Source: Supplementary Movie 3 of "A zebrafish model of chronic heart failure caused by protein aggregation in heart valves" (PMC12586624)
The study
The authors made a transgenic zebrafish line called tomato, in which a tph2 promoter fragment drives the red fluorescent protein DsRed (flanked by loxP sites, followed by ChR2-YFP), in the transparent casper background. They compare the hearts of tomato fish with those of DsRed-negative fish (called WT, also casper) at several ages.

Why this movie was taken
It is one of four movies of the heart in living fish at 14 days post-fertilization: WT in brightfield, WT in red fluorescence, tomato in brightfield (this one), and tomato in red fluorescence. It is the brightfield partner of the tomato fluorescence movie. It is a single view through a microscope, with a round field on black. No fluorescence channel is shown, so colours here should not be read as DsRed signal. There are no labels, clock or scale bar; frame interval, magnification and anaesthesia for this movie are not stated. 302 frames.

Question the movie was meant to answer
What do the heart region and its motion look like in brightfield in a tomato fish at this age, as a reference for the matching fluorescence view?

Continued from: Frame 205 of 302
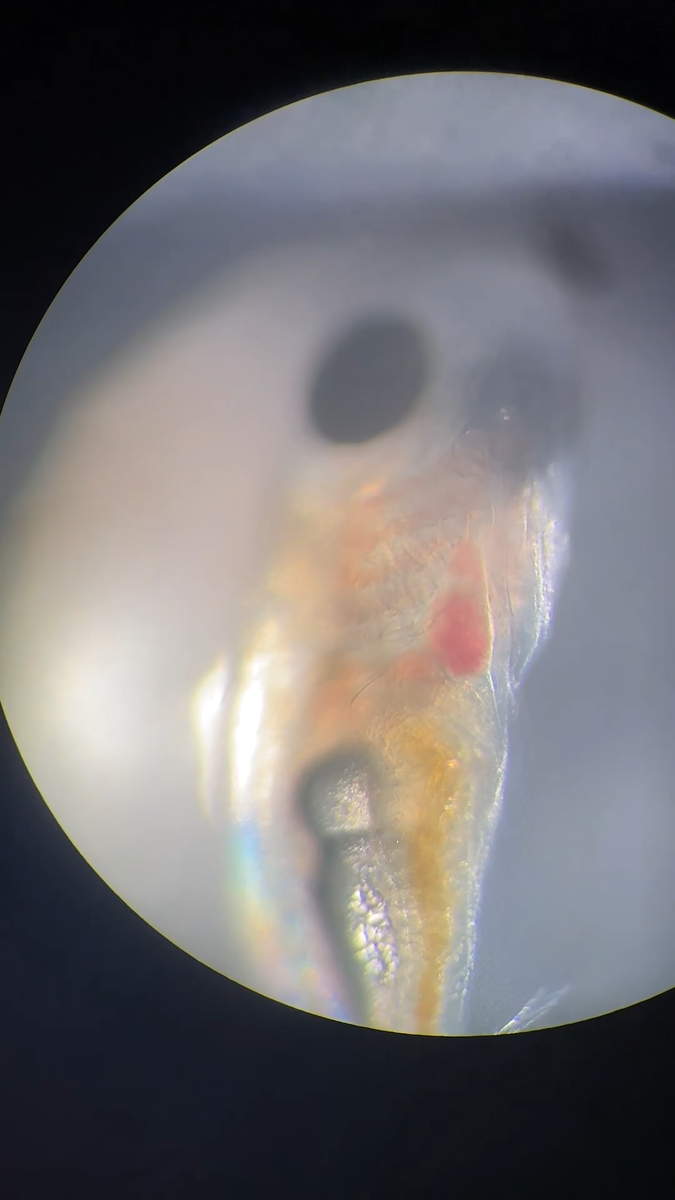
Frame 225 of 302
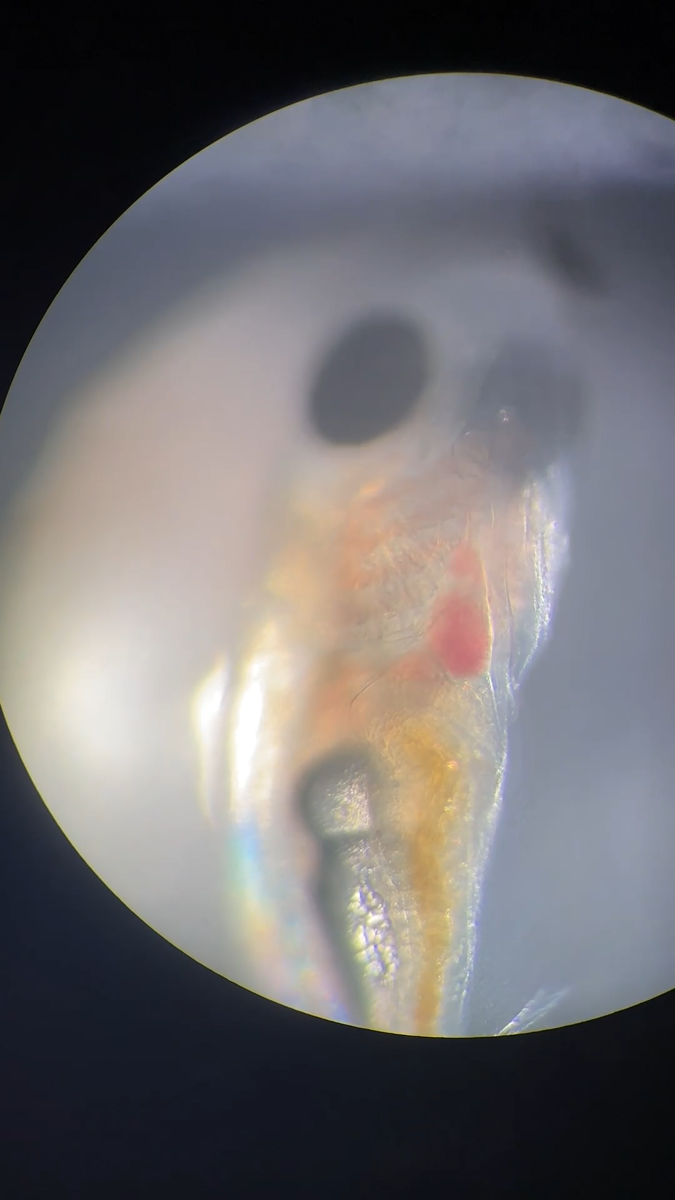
The heart completes two more beats, and at frame 225 the ventricle has just filled the bulbus to its peak. The red lobe is set off from the oval by a paler gap, which may mark the outflow valve, though no leaflets are resolved. The bulbus holds slightly more blood than at frame 205, which was caught earlier in ejection.

At frames 212 and 222 the atrium contracts: the dorsal patch is deep red, the trunk end of the oval is drawn forward, and the bulbus is at its faintest. Three frames after each, the patch has paled, the bulbus is well loaded and the trunk end is large again. Ejection and atrial refilling therefore overlap, as expected when the atrium relaxes while the ventricle contracts. At frames 208 and 218 the oval stays full as the bulbus fades, the slower recoil phase.

These beats are the longest so far, about 9.6 to 9.9 frames, so the mild slowing since the early beats continues. The order of the chambers is unchanged and no beat is dropped.

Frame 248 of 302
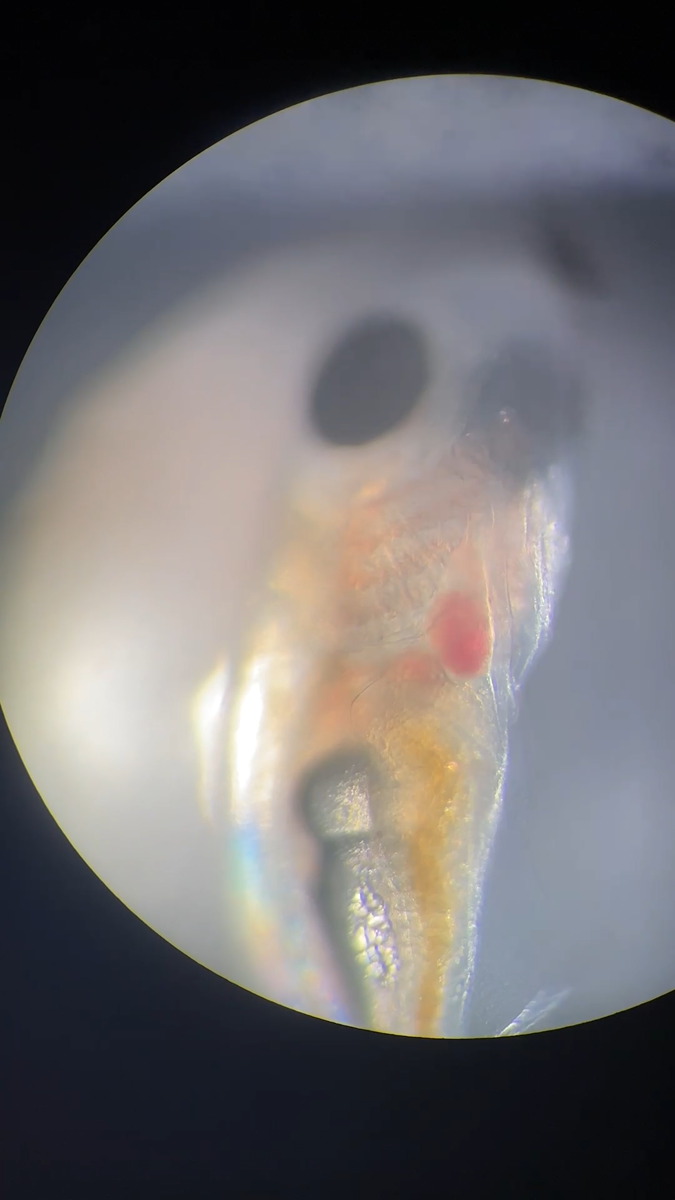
The heart completes two more beats, and at frame 248 the atrium is full and just beginning its next contraction. The bulbus has drained almost completely toward the gills, leaving a rounded oval with no forward lobe, whereas at frame 225 the bulbus was at its fullest. The dorsal patch has started to redden.

The atrium contracted near frames 231 and 240, when the patch was deep red and the oval's trunk end drawn forward. By frame 244 the patch had paled, the trunk end was large again and the bulbus was loaded. The bulbus then emptied by frame 248 while the oval kept its size, as expected for elastic recoil after ejection has ended.

At frame 229 the patch is still pale, so it gains blood only in the last frame or so before the oval shortens. That timing ties its filling to atrial contraction rather than to a slow venous return.

The beats are about 9.3 frames apart here, shorter than the two before frame 225.

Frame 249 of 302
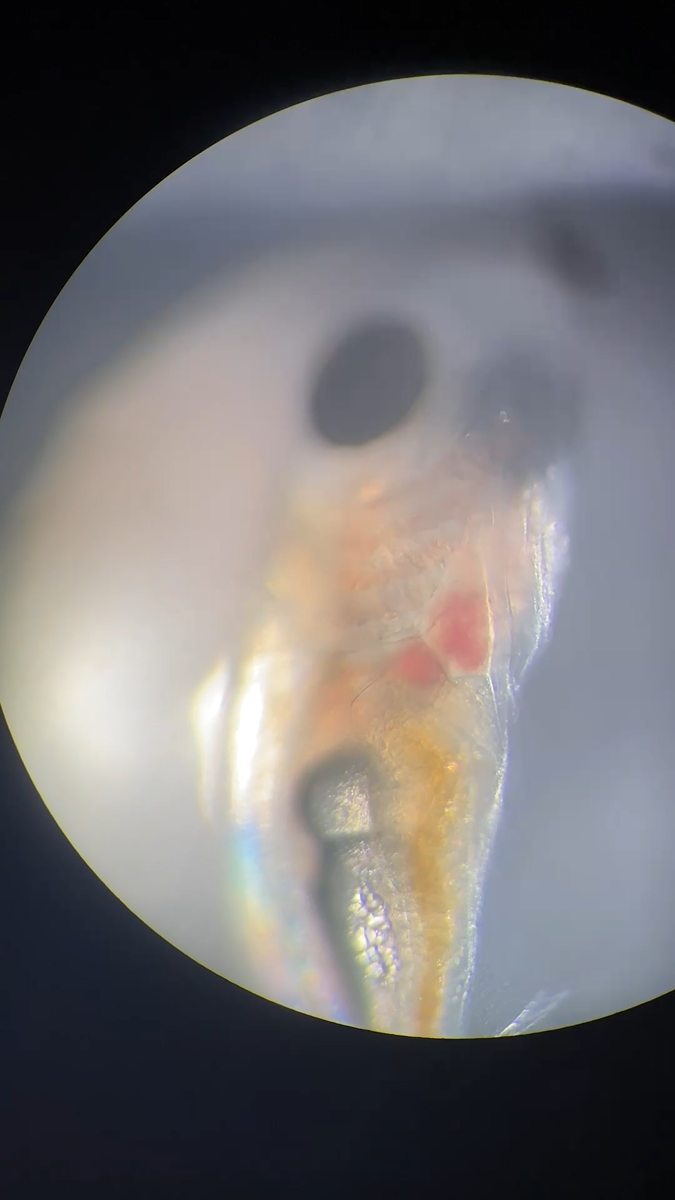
The atrium contracts, and its blood moves on before the bulbus receives any. In a single frame the rounded oval becomes paler and more angular, its trunk end draws forward, and the dorsal patch turns from faint to deep red. The head stays still, so this is cardiac contraction. Its abruptness contrasts with the bulbus drainage seen earlier, which took several frames.

The bulbus grows fainter still in this step. A contracting ventricle would be expected to redden it, so the shortening is more likely atrial systole than the start of ejection. The patch probably gains this blood because it is part of the filling ventricle. Alternatively, it is the sinus venosus, holding blood back while the atrium is squeezed. In embryonic hearts, blood can run backward between chambers before valves form [PMC2773122], but nothing here measures flow direction.

Frame 249 resembles frame 240, nine frames earlier, so the rhythm is unchanged.

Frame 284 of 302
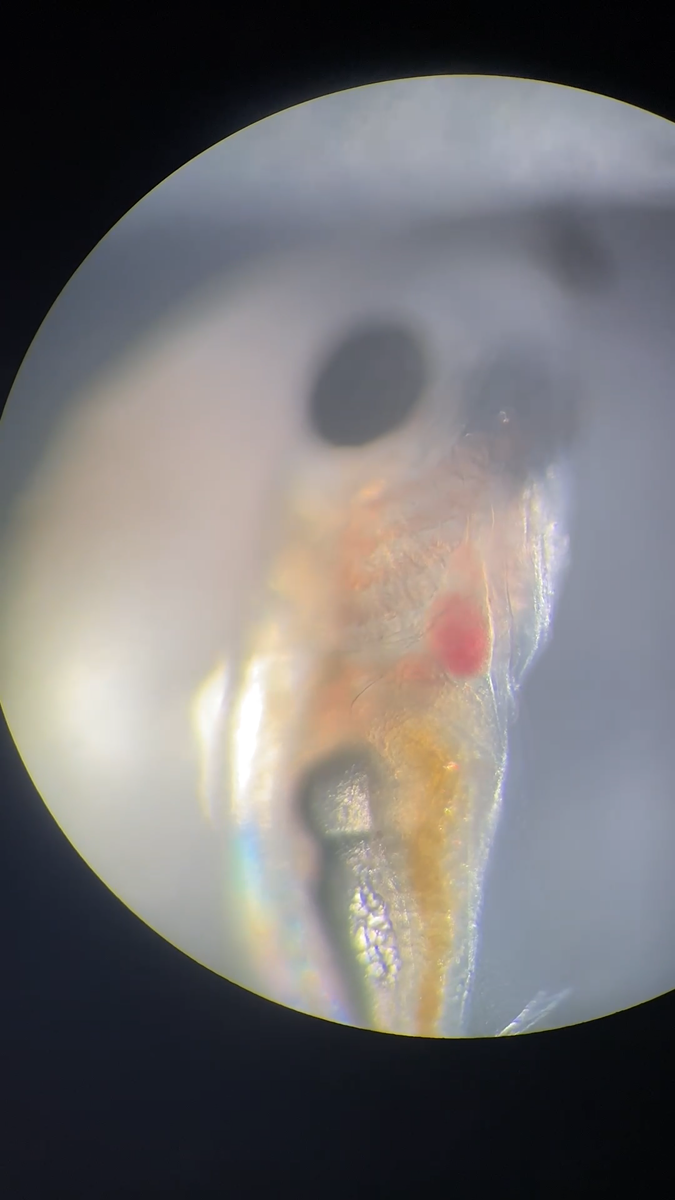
The heart completes about four more beats, and by frame 284 the atrium has refilled while the bulbus has nearly finished draining. The oval is full and rounded, the dorsal patch is fairly pale, and only a faint pink taper extends toward the gills. The next atrial contraction is due.

The contraction seen at frame 249 was followed by ejection: the bulbus filled to a peak near frame 254 and was still well loaded at 255, with the patch pale and the oval's trunk end large again. The atrium contracted again near frames 259, 268 and 277, and the bulbus filled after each.

Frame 267 catches one contraction as it develops, with the patch reddening and the trunk end drawing in. At frame 278 the trunk end is still small but the patch is already fading, so this is the turn from atrial to ventricular contraction rather than weaker filling.

These beats are 9.1 to 9.3 frames apart, close to the average for the movie, so the earlier slowing is easing.

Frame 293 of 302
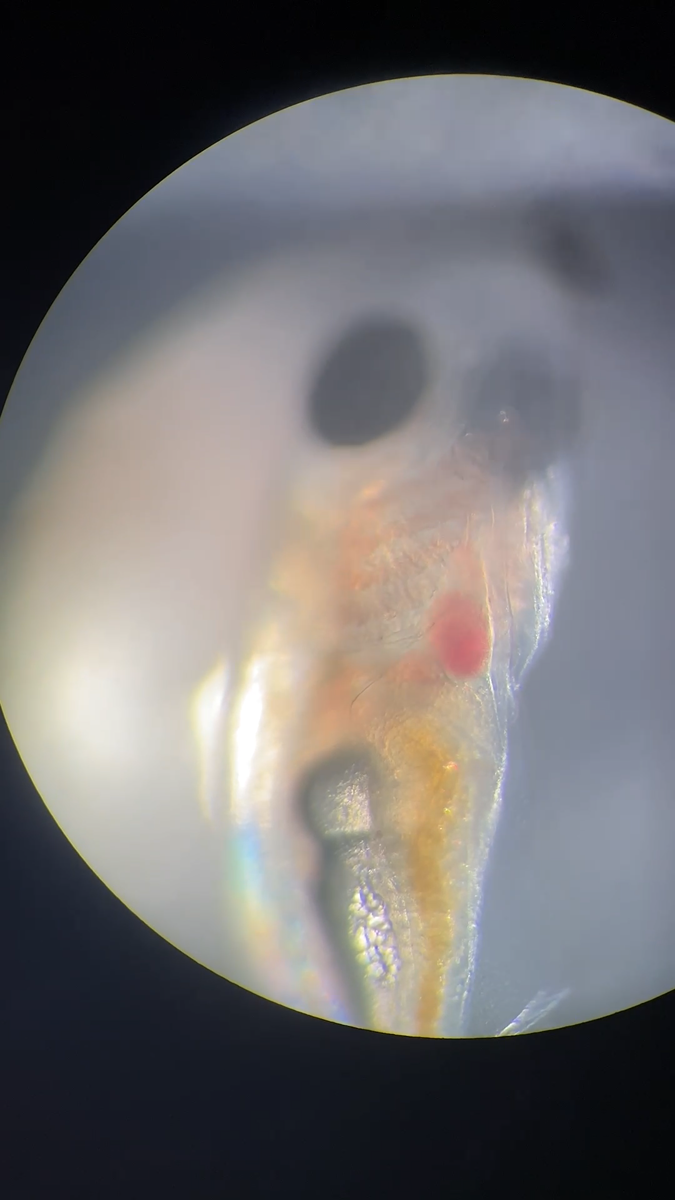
The heart completes one full beat in these nine frames. By frame 285 the trunk end of the oval has narrowed and the dorsal patch has turned deep red, so the atrium is contracting. Frame 284 was the last moment before it. At frame 286 the patch is darkest, the trunk end smallest and the outflow lobe still faint.

At frame 287 the patch is already paler. By 288 it is pale, the trunk end has re-expanded, and the bulbus has begun to redden. The bulbus keeps filling to about frame 290, so ventricular ejection probably spans frames 287 to 290, while the atrium refills. From 291 to 293 the lobe fades beside a full oval, presumably by recoil with the ventricle relaxed.

The space where the lobe appears stays uncovered and pale throughout the shortening, so the lobe is not merely hidden by the contracting chamber. This is the strongest sign that the oval's shortening comes before ejection.

Frames 284 and 293 match, giving about nine frames per beat. Atrial contraction takes about two frames, and ejection with bulbus drainage the rest.

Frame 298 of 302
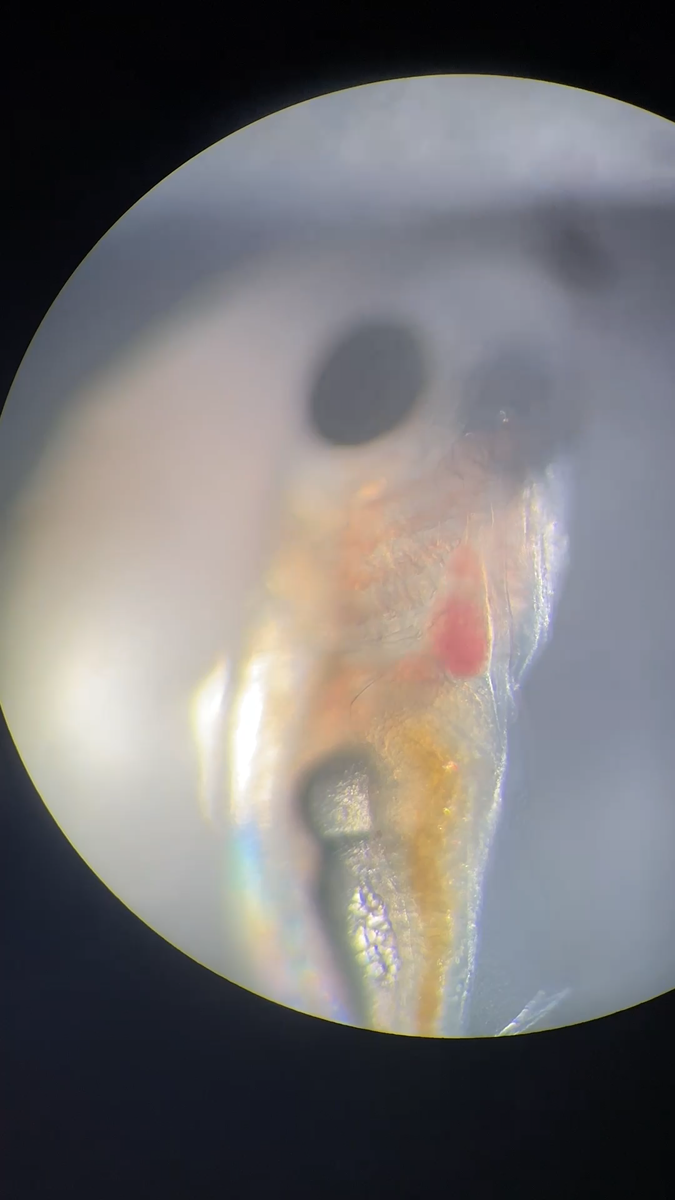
The heart makes one more beat up to active ejection. At frame 294 the dorsal patch abruptly turns deep red as the oval's trunk end begins to shrink, so the atrium is contracting. By 295 the trunk end is small and angular and the patch darkest, while the bulbus is at its faintest. At 296 the patch is already fading, and by 297 it is pale and the trunk end large. At 298 a red bulbus lobe stands beyond the waist and is still filling, probably from the contracting ventricle.

The lobe appears only after the oval has shortened and begun to re-expand. Its place in front of the oval is not covered at frame 295, so overlap does not explain the delay. The simpler reading is that the atrium shortens first and the ventricle, probably at the oval's gill end, ejects next.

Frames 294, 296 and 298 match 285, 287 and 289, giving nine frames for a second closely followed beat. Pacing and atrioventricular conduction therefore look steady from one beat to the next.

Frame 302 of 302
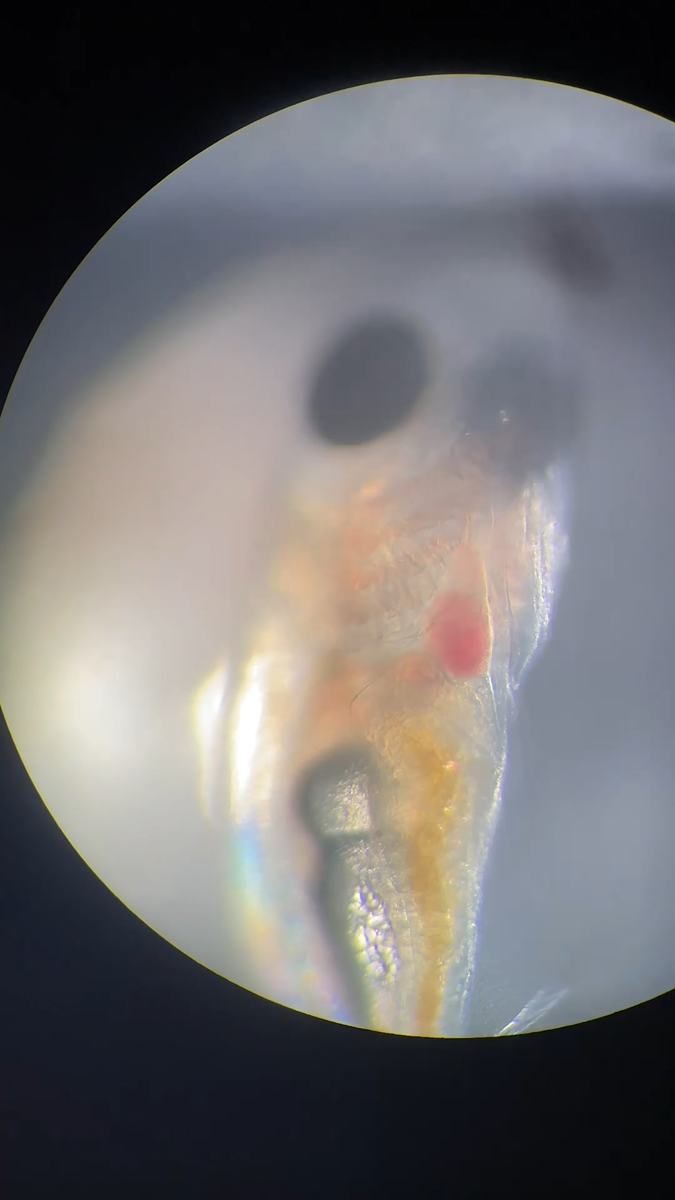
The movie ends with the bulbus arteriosus draining toward the gills and the atrium refilling. The lobe gains a little more blood from frame 298 to 299, the end of ejection, then fades steadily, and by frame 302 only a faint pink taper remains. The oval meanwhile becomes blunter and rounder without shrinking, and the dorsal patch stays pale. This fits elastic recoil behind a closed outflow valve while the ventricle relaxes. The darkening trunk end of the oval is probably venous blood collecting in the atrium.

Frame 302 matches frame 293, so the nine-frame cycle holds once more, and the next atrial contraction would be due just after the movie ends.

As a reference for the fluorescence view, the movie shows an ordered, regular heartbeat with no dropped beat or blocked outflow. It cannot give a rate, show where DsRed is made, or tell whether this heart's function differs from WT.

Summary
The 14-day heart beats in a fixed order, made visible by haemoglobin in the moving blood. The trunk end of the red oval, probably the atrium, empties abruptly. The dorsal patch, and more weakly the oval's gill end, redden at that moment. The bulbus then fills as these pale, probably by ventricular ejection, and drains toward the gills while the trunk end holds its next load.

At frame 79 the bulbus is draining. Between frames 248 and 249 the oval shortens and the patch turns deep red, yet the bulbus grows fainter. Frames 284 to 293 show a whole beat: the oval shortens to 286, the bulbus fills from about 288 to 290, then fades by 293. The same order repeats from 294 to 302.

All 33 beats keep this order, with no dropped beat. The cycle averages about 9.1 frames: 8.8 up to frame 100, about 9.7 between frames 174 and 222, and 8.9 at the end. That mild slowing and recovery assumes a constant frame interval. One bulbus filling per atrial contraction suggests one-to-one conduction.

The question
The movie answers this partly. It clearly shows a blood-filled heart behind the gills, with a full oval and pale patch at frames 79, 171 and 302, and a smaller, angular oval with a deep red patch at frame 249. The eye and swim bladder hardly move, so this is cardiac motion. It therefore gives a positional and motion reference.

Chamber walls and valves are not resolved. Timing places the atrium at the oval's trunk end and the ventricle nearer the bulbus. The patch may be part of the ventricle or the sinus venosus. In the WT brightfield partner, seen more from the side, the order is the same: a dorsal chamber fills slowly and empties abruptly into a ventral one, and the bulbus then fills. Without a frame interval there is no rate. In the fluorescence partner, bright spots in the heart region move once per about 5.4 frames, so the two movies differ in frame rate or heart rate. This movie cannot show which cells make DsRed.

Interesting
First, the bulbus reaches its peak about 0.4 of a cycle after the patch is darkest, then drains over several frames. I am confident of the timing. Elastic recoil sustaining gill flow fits the compliant, non-contractile bulbus of other fish [PMC8596013], but is not measured here. High-speed imaging of red cells and bulbus walls, compared with WT, would test it.

Second, the identity of the dorsal patch matters. If it is ventricle, its reddening is normal filling. If it is the sinus venosus, the atrium may be pushing blood back or blocking inflow. A third reading, in which the oval is all ventricle and the patch is atrium, would require the trunk end to refill while the gill end ejects, which is less likely. Confidence is low to moderate; tracking red cells in labelled chambers by light-sheet imaging would decide.

Third, the swim bladder has a constriction and a rounded front lobe, perhaps an inflated anterior chamber, while the WT partner shows one smooth chamber. In one study wild-type larvae reached this stage at about 16 days and 6.2 mm [PMC8391828], so 14 days is only a little early. The tomato larva may be more advanced than the WT one, which matters when hearts are compared by age alone. Confidence is low from one fish each; standard length would test it.

